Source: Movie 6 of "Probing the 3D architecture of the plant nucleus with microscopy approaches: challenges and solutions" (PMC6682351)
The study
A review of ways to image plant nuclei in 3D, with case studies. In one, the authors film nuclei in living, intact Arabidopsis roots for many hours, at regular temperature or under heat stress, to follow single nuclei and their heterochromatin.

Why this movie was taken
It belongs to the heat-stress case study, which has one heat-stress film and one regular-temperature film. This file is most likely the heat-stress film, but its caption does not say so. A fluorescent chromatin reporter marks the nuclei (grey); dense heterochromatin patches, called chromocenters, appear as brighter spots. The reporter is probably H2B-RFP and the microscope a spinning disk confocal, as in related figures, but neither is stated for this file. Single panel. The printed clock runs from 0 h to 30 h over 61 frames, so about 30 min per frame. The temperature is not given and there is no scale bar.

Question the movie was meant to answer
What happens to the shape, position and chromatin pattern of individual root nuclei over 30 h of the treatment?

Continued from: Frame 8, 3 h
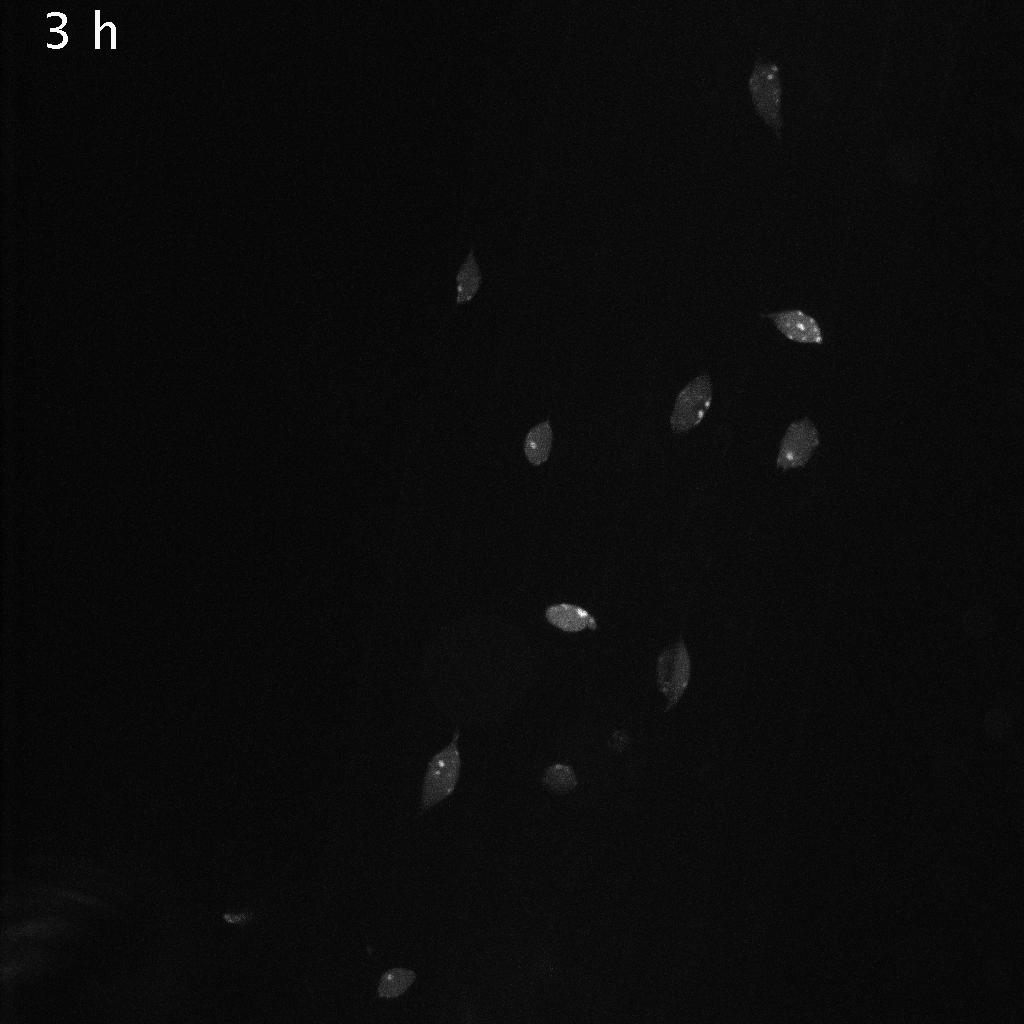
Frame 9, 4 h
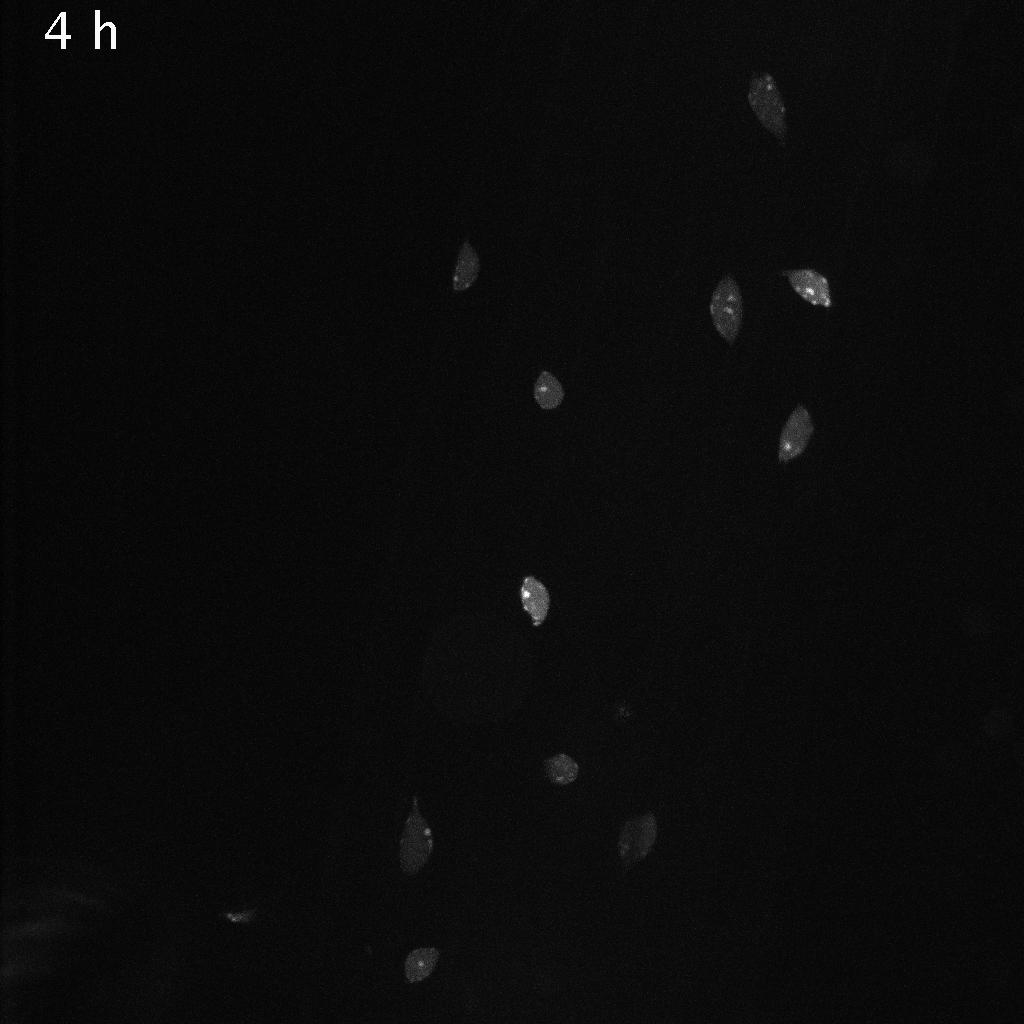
The cells are still transporting their nuclei in opposite directions at about 4 h, and some nuclei now also roll. The nucleus with paired chromocenters ran about one and a half lengths along the root, and its chromocenters shifted from one edge to the middle of its profile. Rolling about its long axis would turn peripheral chromocenters toward the viewer, without any migration through the nucleus. The tailed spindle similarly shows its main focus at one edge now. Their fainter foci could hint at loosening, but the changed view is a sufficient explanation.

The dim spindle apparently reversed, travelling over two lengths with its chromatin-poor strip still faintly visible, so that strip is probably a lasting feature. The tailed spindle retreated about another length with its tail trailing again, favouring drag or a tether over pulling at the tip.

The bright knobbed nucleus swung from crosswise to lengthwise, while the plumper one advanced about a length and lost its point. Clear chromocenters persist in both.

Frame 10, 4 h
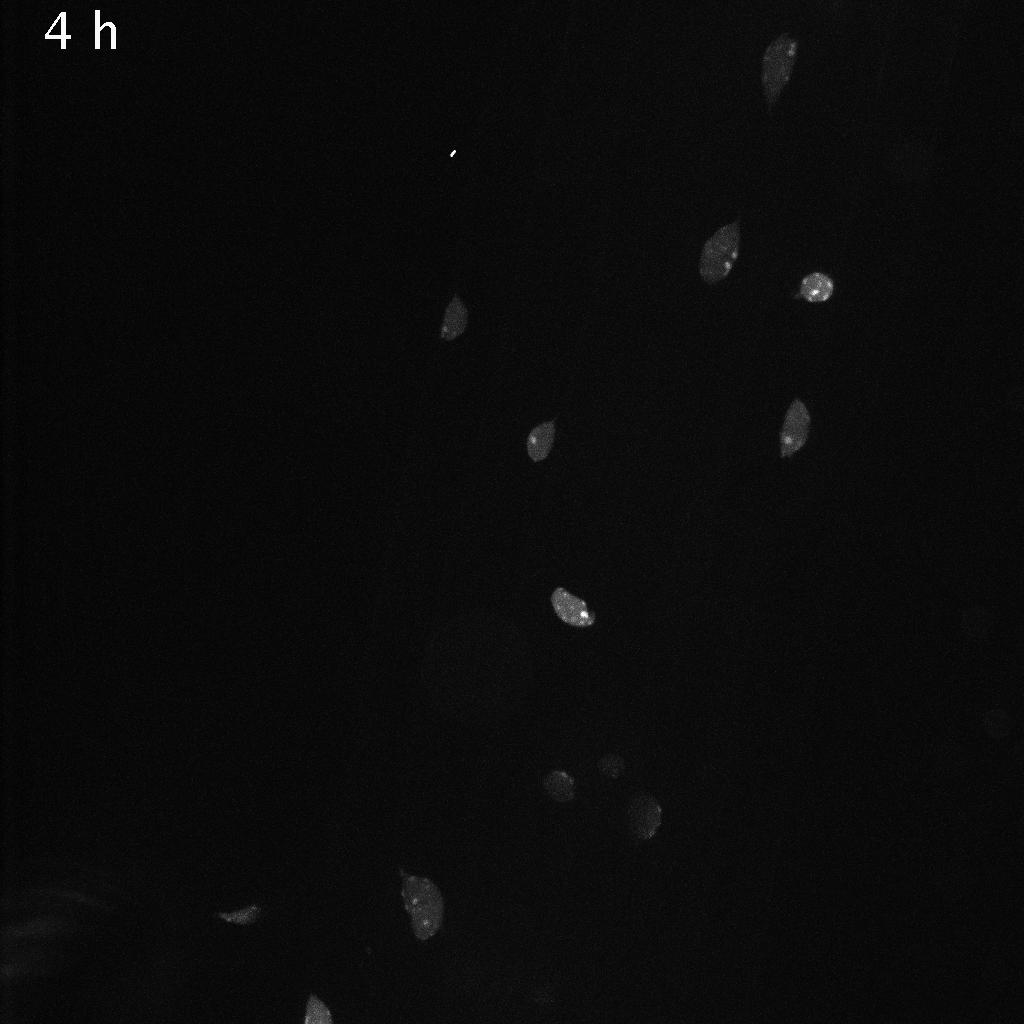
The cells keep moving their nuclei in opposite directions at about 4.5 h, and the nuclei still roll. The nucleus with paired chromocenters advanced nearly a length, and its two foci are back at one edge and distinct again. Their fainter look last time was therefore probably a matter of view, not loosening. The tailed spindle's foci went the other way, from edge to mid-profile, as it retreated about a length.

That spindle's tail, now short and kinked, trails again. The plumper nucleus ran over a length with its single focus intact and drew out a fine new tail behind it. Drag or a rear tether fits both, but the paired-chromocenter nucleus travelled point first, so a tip does not predict direction.

The bright nucleus at the root's side rounded up almost in place, keeping several compact chromocenters. The bright knobbed one tilted, and its main focus now lies at its other end, so it probably flipped again. The fainter rounded nuclei probably shifted in depth.

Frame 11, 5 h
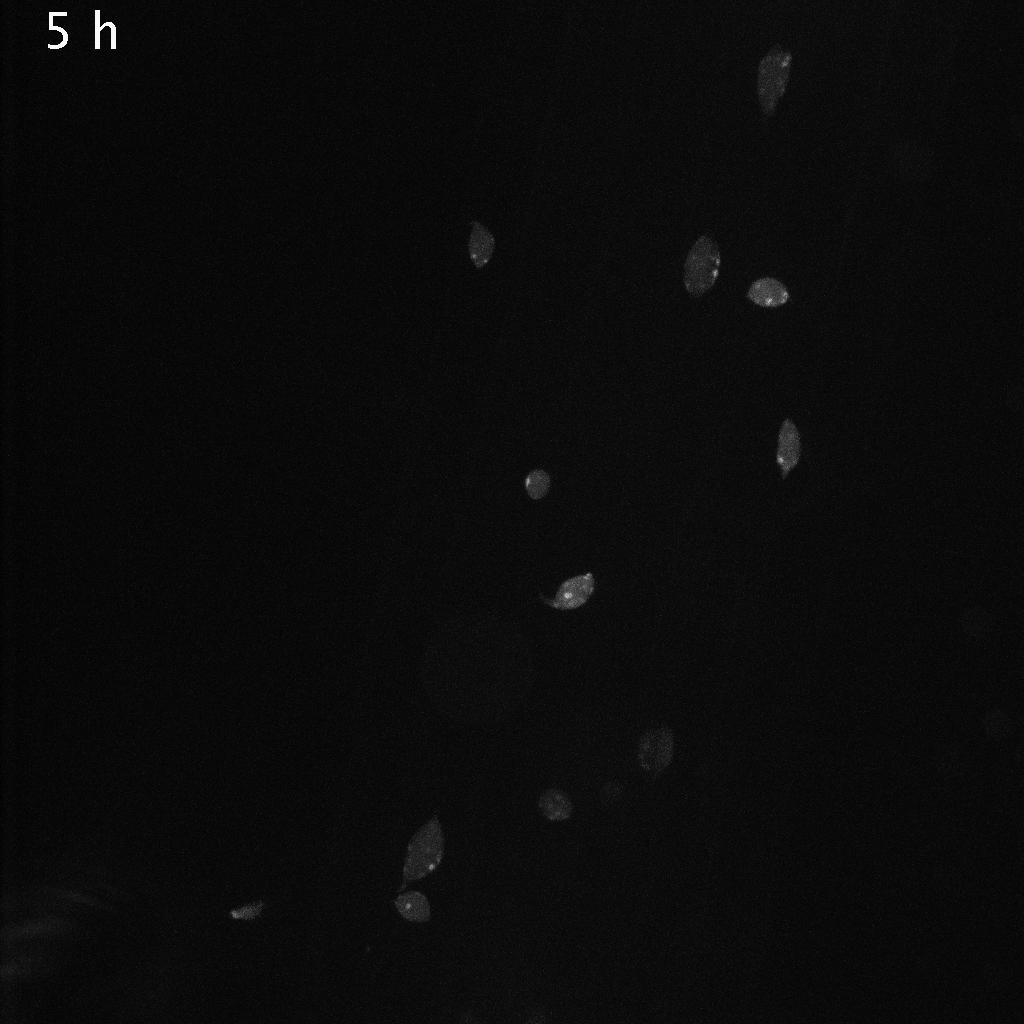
The cells are still moving and turning their nuclei at about 5 h, now across the root as well as along it. The bright nucleus at the root's side slid sideways by about its own length while nearby nuclei shifted much less, so some cytoskeletal tracks probably run around the cell. It moved toward the side where its small tail had pointed, again showing that a tail can lead or trail.

The plumper nucleus advanced about a length but lost its trailing tail and rounded. Its single focus now lies flat against one edge, so it probably turned, and that chromocenter likely sits at the nuclear periphery; its earlier central position was probably a matter of view. The bright knobbed nucleus pivoted nearly in place and drew out a long curved tail again.

Two nuclei now lie almost end to end lower in the root. Their unequal sizes and lack of mitotic chromosomes favour chance approach over division. Chromocenters remain compact, with no clear loosening.

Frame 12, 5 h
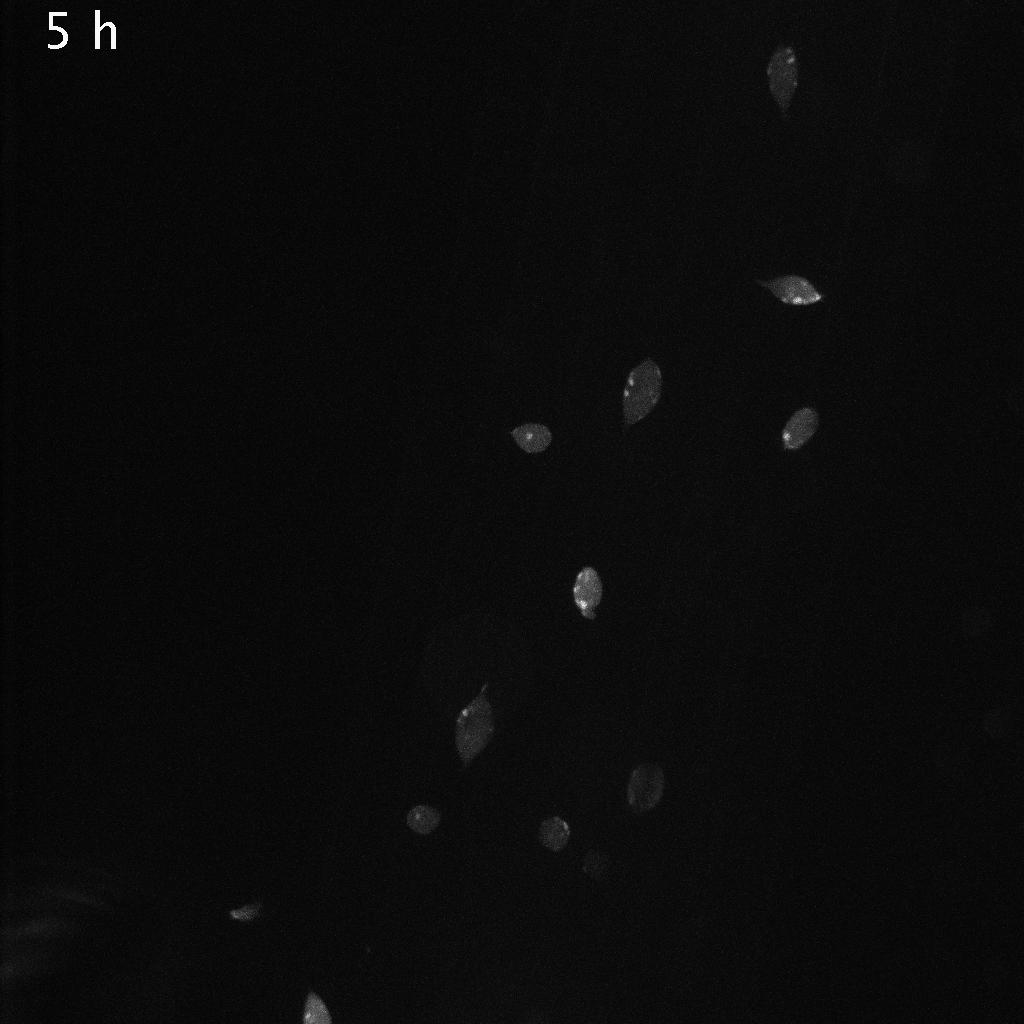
The cells are still carrying nuclei both ways along the root at a little over 5 h, with no sign of slowing. The nucleus with paired chromocenters ran about two lengths, and its pair now lies along the opposite edge with similar spacing, so it probably rolled about half a turn with its heterochromatin fixed in place. The lower spindle went nearly two lengths the other way, and its main focus likewise switched side and end, as a flip would produce. Its small neighbour apparently followed it but is now well separated, which supports chance approach over division.

The bright nucleus at the root's side slid across by less than a length and drew out a tail from its rear, while the tail's tip lies near the old rear edge. That fits a local tether, or drag.

The plumper nucleus now shows its single focus mid-profile again, consistent with turning. One small spindle has gone and a bright nucleus has entered, probably through migration. Chromocenters remain compact.

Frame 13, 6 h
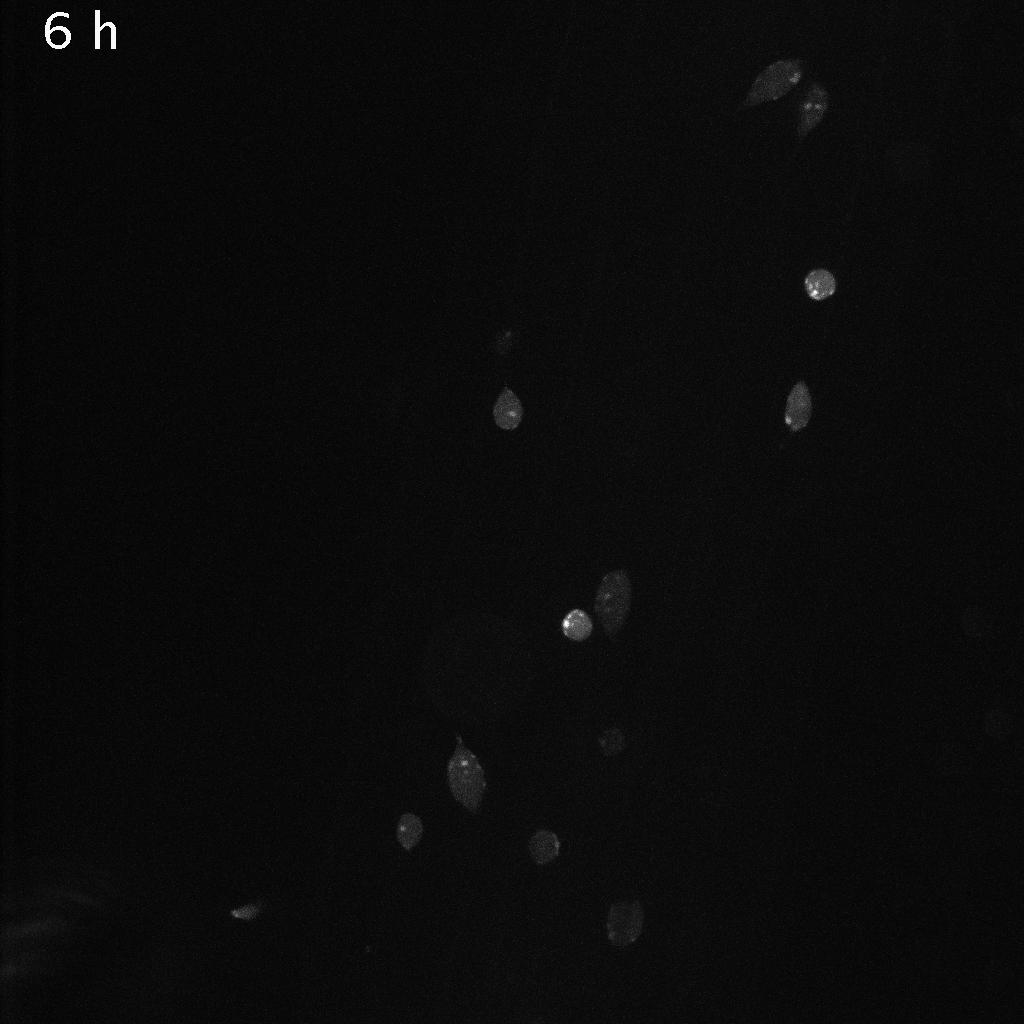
The cells still transport nuclei at about 6 h, but two bright nuclei now present smooth round profiles instead of elongated ones. The one at the root's side lost its tail, while the knobbed one lost its protrusion. Each circle is about as wide as the old short axis, so the nuclei may be seen end-on. Relaxed cytoskeletal tension could also round them, but most other nuclei remain elongated, so general cytoskeletal collapse is unlikely. Both keep several compact chromocenters.

The plumper nucleus turned about a quarter turn with its single focus intact, so its tip now points along the root. The nucleus with paired chromocenters probably ran about three lengths, if the dim spindle beside the rounded one is the same nucleus. Its foci are fainter and mid-profile, which rolling or greater depth can explain, so loosening is not established. The lower spindle retreated over half a length with its tail trailing, again fitting drag or a tether.

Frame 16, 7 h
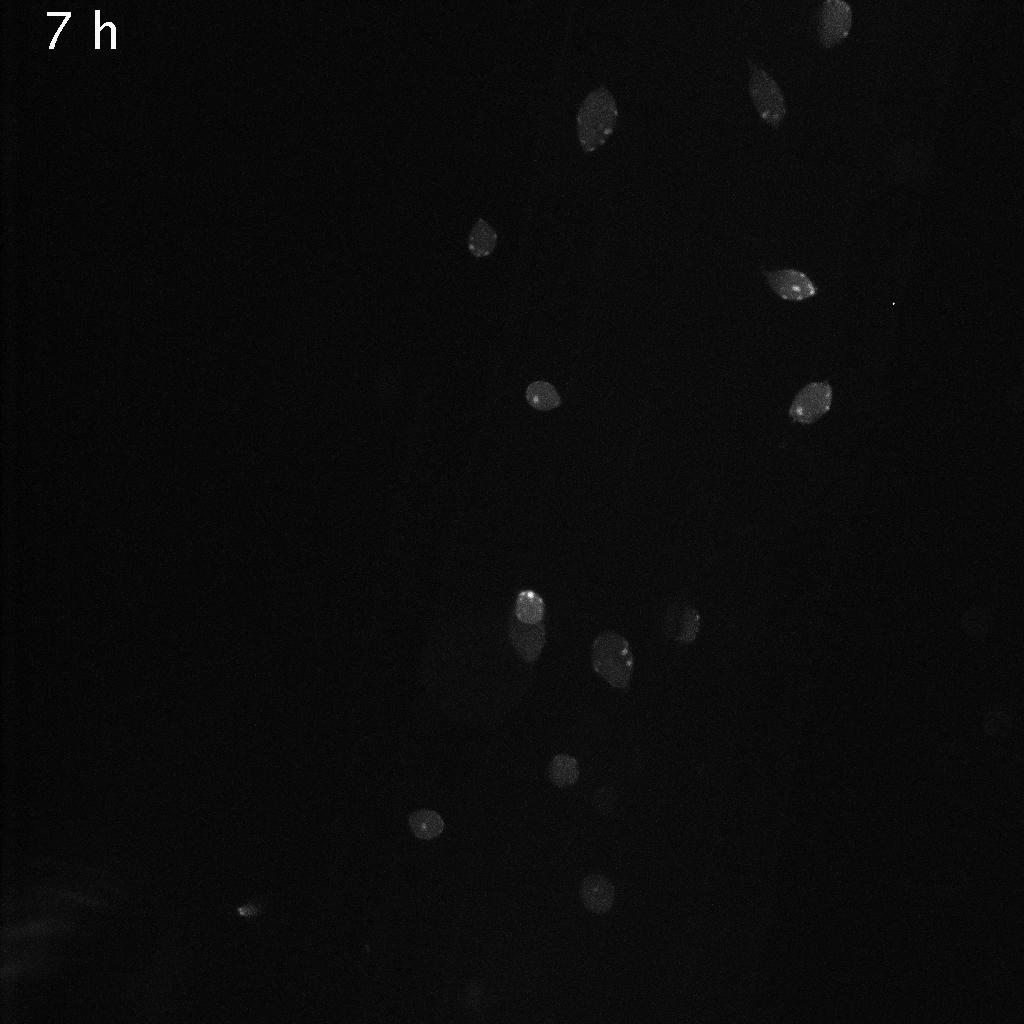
The cells are still transporting nuclei in opposite directions at about 7 h, and the recent rounding has reversed. The bright nucleus at the root's side became a crosswise, tailed spindle again, while the bright knobbed one passed through a pointed spindle before presenting a dome. The circles were therefore transient, as end-on views or brief relaxation would produce, not lasting collapse of the cytoskeleton.

The plumper nucleus ran over three lengths down its cell and then came back, so its small net displacement hides a long excursion. A dim nucleus, probably the one with the chromatin-poor strip, instead kept one heading for several lengths. Bidirectional and sustained runs both fit myosin on actin cables.

The likely paired-chromocenter nucleus moved its foci from one edge through mid-profile to the other, supporting rolling. The bright dome now overlaps a dim nucleus that approached separately, so overlap at different depths is likelier than fusion or division. Chromocenters remain compact, without clear heat-induced loosening.

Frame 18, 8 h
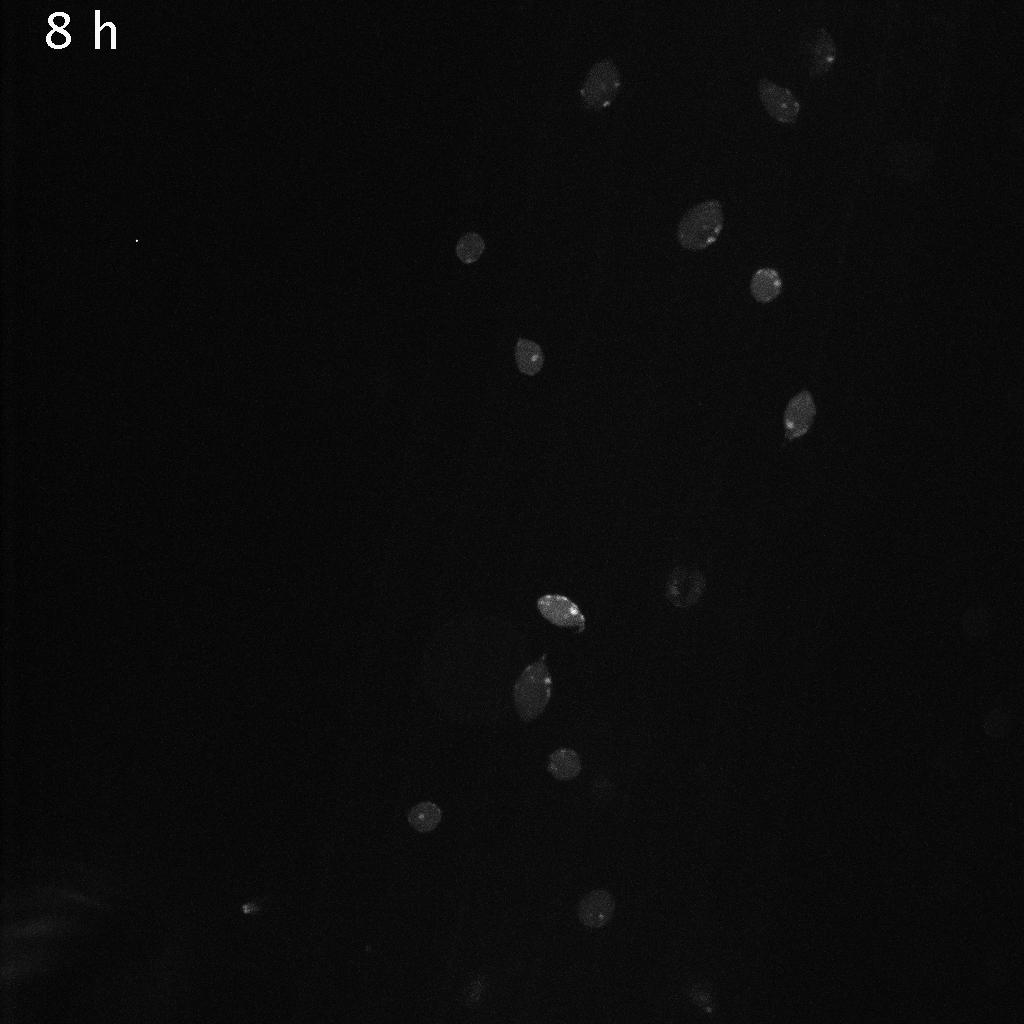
The cells are still moving nuclei along the root at about 8 h, and one made a remarkably sustained run. A nucleus with two prominent chromocenters, most likely the paired-chromocenter one, travelled seven or so lengths in about an hour, at roughly constant pace and without visible reversal. Its pair went from one edge to mid-profile and back to an edge, as rolling would produce. Two other nuclei, including the plumper one, ran down their cells by about two lengths or less and then returned. Steady one-way transport beside shuttling argues against root drift and fits active actin-myosin transport.

The bright dome and the dim nucleus have separated intact, confirming chance overlap. The bright one turned crosswise and drew out a kinked tail. The one at the root's side looks round again, now at the opposite limit of its sideways path from its earlier round view, as an elongated nucleus seen end-on at its cell's side would.

The dim nucleus that made the long one-way run has come to rest beyond them, its chromatin-poor strip clearly visible. The strip has therefore outlasted the journey and is probably a fold or groove, though a nucleolus is possible. Chromocenters elsewhere remain distinct, with no general loosening.

